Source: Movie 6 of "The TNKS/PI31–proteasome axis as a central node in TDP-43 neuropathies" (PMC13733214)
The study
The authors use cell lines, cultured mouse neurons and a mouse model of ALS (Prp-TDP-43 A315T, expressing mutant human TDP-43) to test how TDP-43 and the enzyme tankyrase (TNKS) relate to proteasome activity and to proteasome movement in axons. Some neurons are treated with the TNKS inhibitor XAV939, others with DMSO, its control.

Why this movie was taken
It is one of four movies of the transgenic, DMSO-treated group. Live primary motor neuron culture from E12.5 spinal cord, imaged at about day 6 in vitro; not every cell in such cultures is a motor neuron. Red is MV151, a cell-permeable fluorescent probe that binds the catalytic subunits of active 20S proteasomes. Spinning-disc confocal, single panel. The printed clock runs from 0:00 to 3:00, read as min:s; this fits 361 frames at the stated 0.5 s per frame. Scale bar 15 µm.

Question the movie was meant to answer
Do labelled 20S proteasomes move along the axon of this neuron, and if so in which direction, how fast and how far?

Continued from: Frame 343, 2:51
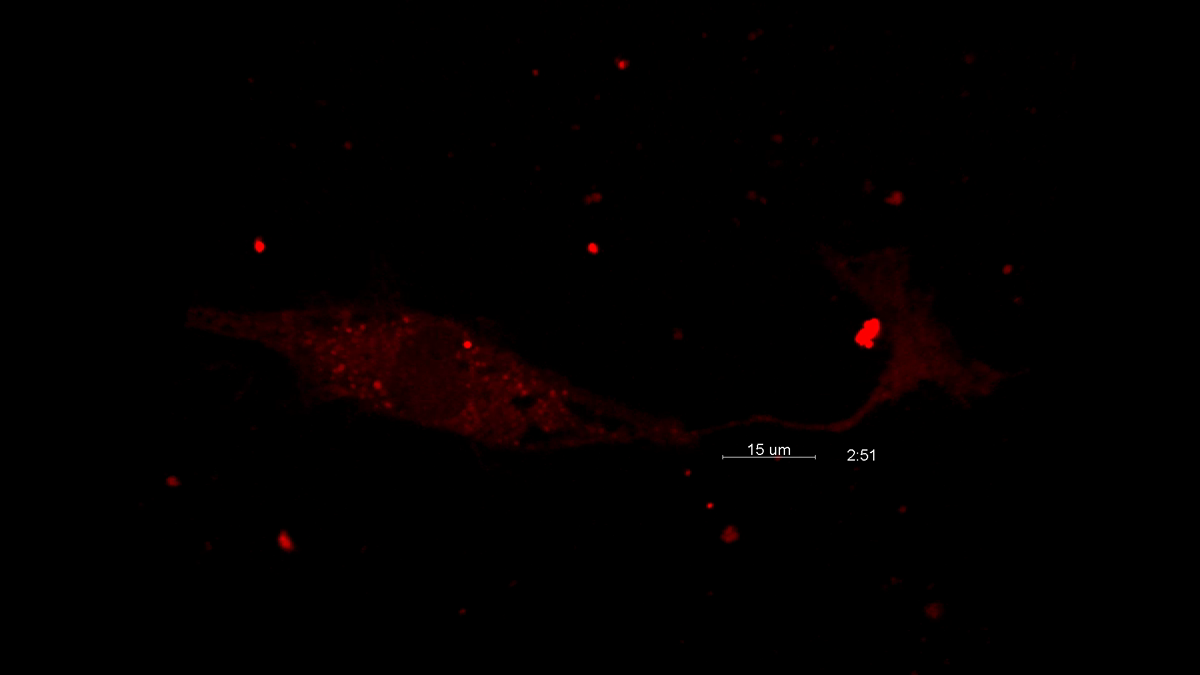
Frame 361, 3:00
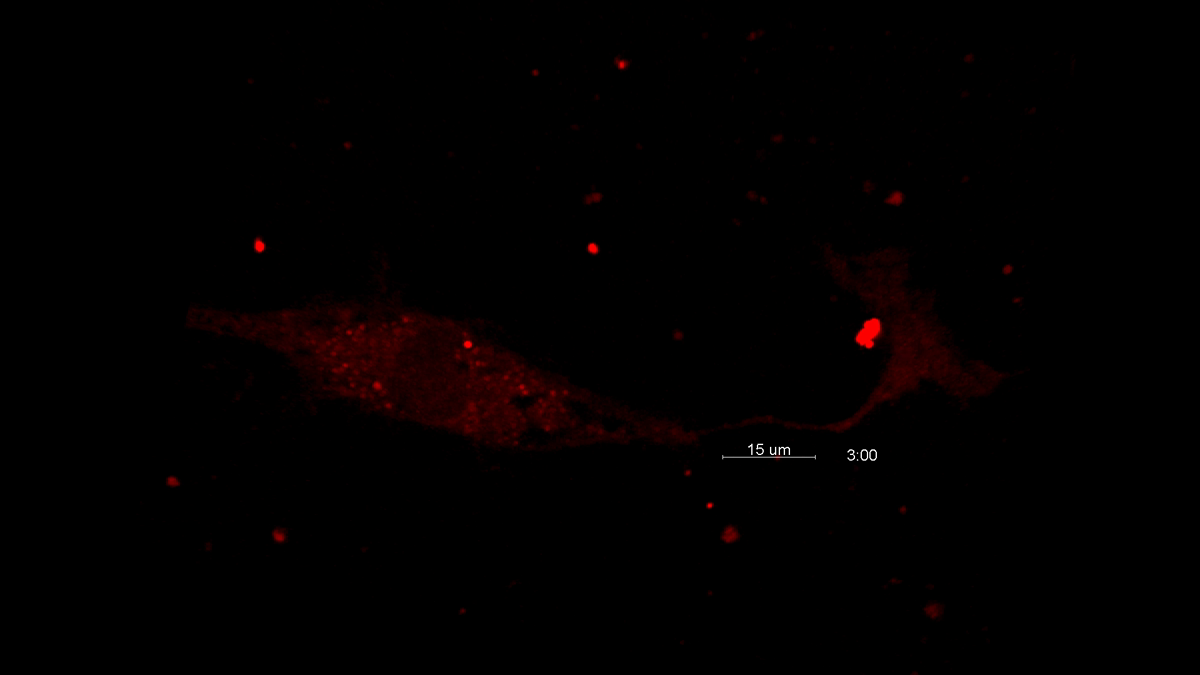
The axon ends the recording still carrying labelled bodies inward. Over these last 9 s one of the bodies paused at the bend sets off toward the soma, moving close to 2 µm at 0.2 to 0.3 µm/s, and the body nearer the base creeps on by about a micron. The other stays at the bend, so the brightening there is resolving into separate cargoes, each restarting on its own schedule. The two earlier arrivals stay at the soma's edge and within its taper. Probably dynein is engaging intermittently on each cargo.

Activity probes of this kind are known to bind active sites covalently and irreversibly (PMC6710370), so loss of label from moving proteasomes is unlikely; the label could, however, travel with proteasomes that are being degraded inside an autophagic vesicle. Because the probe also inhibits the sites it labels, it might itself affect behaviour.

In the soma, the brightest puncta stay anchored beside the nucleus and the smaller ones only flicker in place. A faint fringe along the soma's margin persists, probably thin actin-based protrusions. The separate body away from the cell shifts and dims irregularly, as loose debris would.

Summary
Proteasomes degrade ubiquitin-tagged proteins, and axons need them far from the soma; in other neurons they arrive by diffusion and motor-driven transport. In this mutant TDP-43 neuron, MV151 marks a diffuse pool throughout the cell, and most bright puncta sit in the soma around a punctum-free oval, probably the nucleus. The somatic puncta are confined: the two brightest stay within about half a micron of their places, and smaller ones mostly jiggle. The axon behaves differently. Labelled bodies move along it throughout, mostly toward the soma, in runs broken by pauses. One leaves mid-axon at about 0:06, parks at the axon's base at 0:48 and enters the soma's taper by 2:06; another reaches the soma's edge by 2:40. Others emerge from the thicker distal axon at about 0:32, 0:57 and 1:30. One mid-axon body moves outward by about 5 µm until 1:24, passing inward cargo on the way. Two bodies pause at the bend from about 2:13 and 2:22. The cell surface remodels slightly: a thin spike, probably a filopodium, is clear from 1:43 and faint by 2:06. Whole-cell signal falls by about a quarter, in nucleus and cytoplasm alike, probably through photobleaching.

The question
The movie answers the question: labelled bodies move along the axon in both directions, with a strong inward bias. Counting only stretches faster than 0.1 µm/s, inward movement adds up to roughly 70 µm and outward to about 9 µm. Speed within those stretches averages 0.2 to 0.3 µm/s either way; the fastest run, inward at 0:57 to 1:03, approaches 1 µm/s. Inward trips are typically 4 to 9 µm between long pauses. The longest continuous inward track is about 9 µm in 31 s (1:25 to 1:56), and one body covers about 12 µm in nearly three minutes, mostly by creeping. The clearest outward trips are 5 µm over 76 s (0:08 to 1:24), and about 3 µm at 0.35 µm/s (1:55 to 2:03). Identities are uncertain where bodies meet between 1:10 and 1:26, so the apparent reversal there may be a crossing; weaker tracks in the distal expansion are less certain. Directed runs and reversals fit dynein and kinesin on microtubules, which the movie does not label. Dispersed proteasomes may also diffuse unseen. In the study's other recordings, a wild-type DMSO neuron also carries moving bodies, many toward its soma, while another transgenic DMSO neuron shows almost none. Single cells therefore vary, and this one cannot link its pattern to mutant TDP-43 or tankyrase.

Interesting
1. Traffic is strongly inward, and faint bodies leave the neck of the distal expansion. This resembles autophagosomes, known to form in distal axons and move back to the soma (PMC5235353), so the bodies may be proteasomes being returned in vesicles, or probe in late endosomes, rather than working proteasomes being supplied. I am confident of the bias, not the identity. Co-imaging with LC3, Rab7 and a tagged proteasome subunit, with dynein inhibition, would test this.

2. A distal body moves inward, reverses outward at 1:55 and turns back by 2:06, and another wavers beside the soma before entering. One cargo may carry both motors, the balance switching between them. The reversals are clear, their cause is a guess. Acute inhibition of kinesin or dynein in turn, with faster tracking, would tell switching motors from drift.

3. Somatic puncta stay clustered beside the nucleus while axonal bodies run, and arrivals slow sharply at the soma's edge. They could be anchored proteasome clusters, or lysosomes holding delivered probe. I am confident of their stability, not their identity. A lysosome marker, a tagged subunit and competition with an unlabelled proteasome inhibitor would distinguish these.

